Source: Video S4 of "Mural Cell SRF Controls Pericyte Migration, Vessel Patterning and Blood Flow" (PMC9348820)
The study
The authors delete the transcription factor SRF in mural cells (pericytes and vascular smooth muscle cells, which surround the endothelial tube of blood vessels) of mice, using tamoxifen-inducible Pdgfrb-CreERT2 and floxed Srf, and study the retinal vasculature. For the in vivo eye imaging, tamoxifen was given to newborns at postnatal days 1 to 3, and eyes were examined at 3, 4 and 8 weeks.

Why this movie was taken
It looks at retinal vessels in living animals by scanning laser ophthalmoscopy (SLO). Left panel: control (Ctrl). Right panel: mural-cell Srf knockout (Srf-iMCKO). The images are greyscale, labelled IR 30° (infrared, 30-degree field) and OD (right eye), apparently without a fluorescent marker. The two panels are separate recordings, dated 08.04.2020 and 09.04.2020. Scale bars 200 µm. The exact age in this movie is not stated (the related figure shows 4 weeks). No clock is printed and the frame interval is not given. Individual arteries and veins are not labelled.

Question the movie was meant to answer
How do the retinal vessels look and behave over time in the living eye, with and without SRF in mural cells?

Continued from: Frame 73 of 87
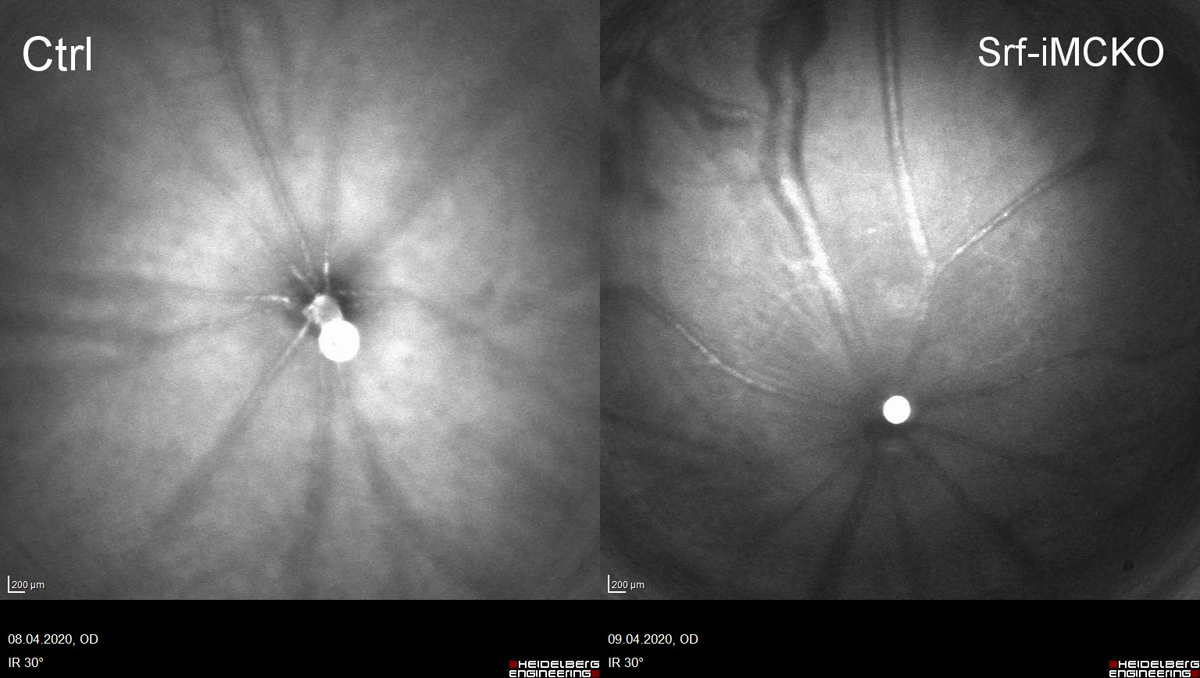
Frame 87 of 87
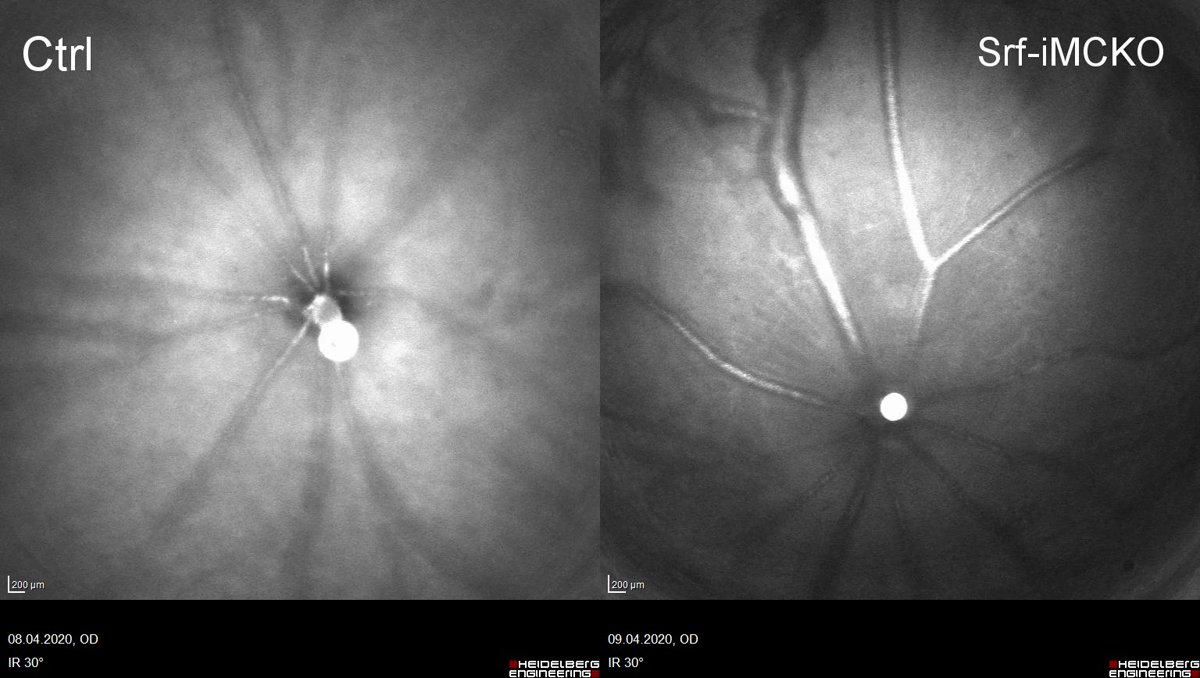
The Srf-iMCKO vessels end the recording in the form they began it, cycling without progressing. The widest vessel still has its bends and peripheral dark bulge, at the same width between its dark edges, and the forked vessel divides at the same place, so the calibre defect was established before imaging. It is probably the outcome of weeks of weak contractile tone and wall remodelling.

Three returns occur here. The reflexes stay dim through frame 76 and are full at frame 77, fade until frame 81 or 82, return by frame 83, fade again until frame 86 and are bright in the last frame. In frame 82 the curving vessel and the stem of the forked vessel are already bright, one frame before the widest regains its waist, repeating the earlier order.

The fades are shared, and neither a breath nor a pulse can be ruled out. Small whole-retina shifts at frames 74 and 80 fall within the fades, but the return at frame 87 has no such shift in the frames before it. Vessel-edge tracking with pulse and breathing records would separate them.

The control retina shifts sideways at frames 74 and 82 and returns each time, its vessels unchanged in calibre. The supported difference is therefore lasting enlargement of one vessel and a much stronger reflex cycle; flow, arteriovenous identity and the size of any wall pulse remain unresolved.

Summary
Retinal arteries and veins run through the optic nerve head, and mural cells wrap their endothelial tubes, setting calibre and resisting pressure. In smooth muscle elsewhere, SRF drives the contractile genes needed for this.

From frame 1 to 87, control vessels keep a moderate, even calibre. Their whole retina jerks briefly sideways about every 8.4 frames, probably with each breath, and reflexes near the nerve head vary by only about a tenth. In the Srf-iMCKO eye, the widest vessel keeps its bends, uneven calibre and peripheral bulge throughout. The enlargement therefore predates the recording and probably reflects weak tone plus wall remodelling.

On this stable form runs a fast cycle. Reflexes on several mutant vessels dim and recover, for example bright at frame 5, subdued at 27 and bright at 52. The widest vessel recovers 16 times, at intervals of 4 to 9 frames, usually fading slowly and returning within one frame. The mutant retina also makes small whole-field shifts about every 7.7 frames, but recoveries are not locked to them. The dark outer margins spread by about 4% in the widest vessel as reflexes return. Breathing alone is thus an insufficient explanation; a heartbeat moving the walls or the whole retina may contribute.

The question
Partly answered. Without mural-cell SRF, one large retinal vessel is wide and irregular, roughly one and a half to two times the control calibre and wider still at its bulge, while the forked vessel is no wider than control vessels. Frames 1, 52 and 87 show this clearly, and its persistence indicates lasting remodelling. Mutant reflexes also cycle about three times more strongly than those near the control nerve head. The authors describe this as strong motion of dilated vessels, indicating lost tone. The movie is compatible with that, because recovery is abrupt and the margins spread slightly, but the spread is small, similar in thinner vessels, and could partly come from focus. The sideways lean of the wide vessel near frame 9 is shared by its neighbour and is eye movement. Missing timing, different focus and one eye per genotype prevent a firm conclusion about pulsation. Flow and vessel identity are not shown.

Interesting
1. The mutant cycle is asymmetric and irregular. Mice under ketamine and xylazine have heart rates of roughly 240 to 330 beats per minute [PMC8222234, PMC13104790], and this type of scanner takes 4.7 frames per second in its high-resolution mode [PMC13405817]. If similar conditions held here, the heartbeat would be undersampled and could appear as a slower, distorted rhythm. The asymmetry is well supported; its cause is not. Faster edge tracking with ECG and respiration records would separate pulse from breath.

2. The widest vessel enlarges peripherally, beyond where its side branch joins. In another study of Srf-iMCKO mice, large surface vessels bulged at four weeks and severely affected eyes had peripheral shunts between arteries and veins [PMC10454173]. A high-flow shunt is therefore plausible here, as is a weak wall segment, but no connection is visible. Fluorescein angiography, Doppler OCT and arterial and venous markers in the same retina could test it.

3. The forked and curving vessels often brighten one frame before the widest one, and vessels across the nerve head look much less altered. Vessel type, patchy Srf deletion or wall stiffness could explain this, as could tilt and focus. I have low confidence in a biological cause. Imaging all sectors at matched focus, then mapping SRF and smooth muscle actin, would test it.

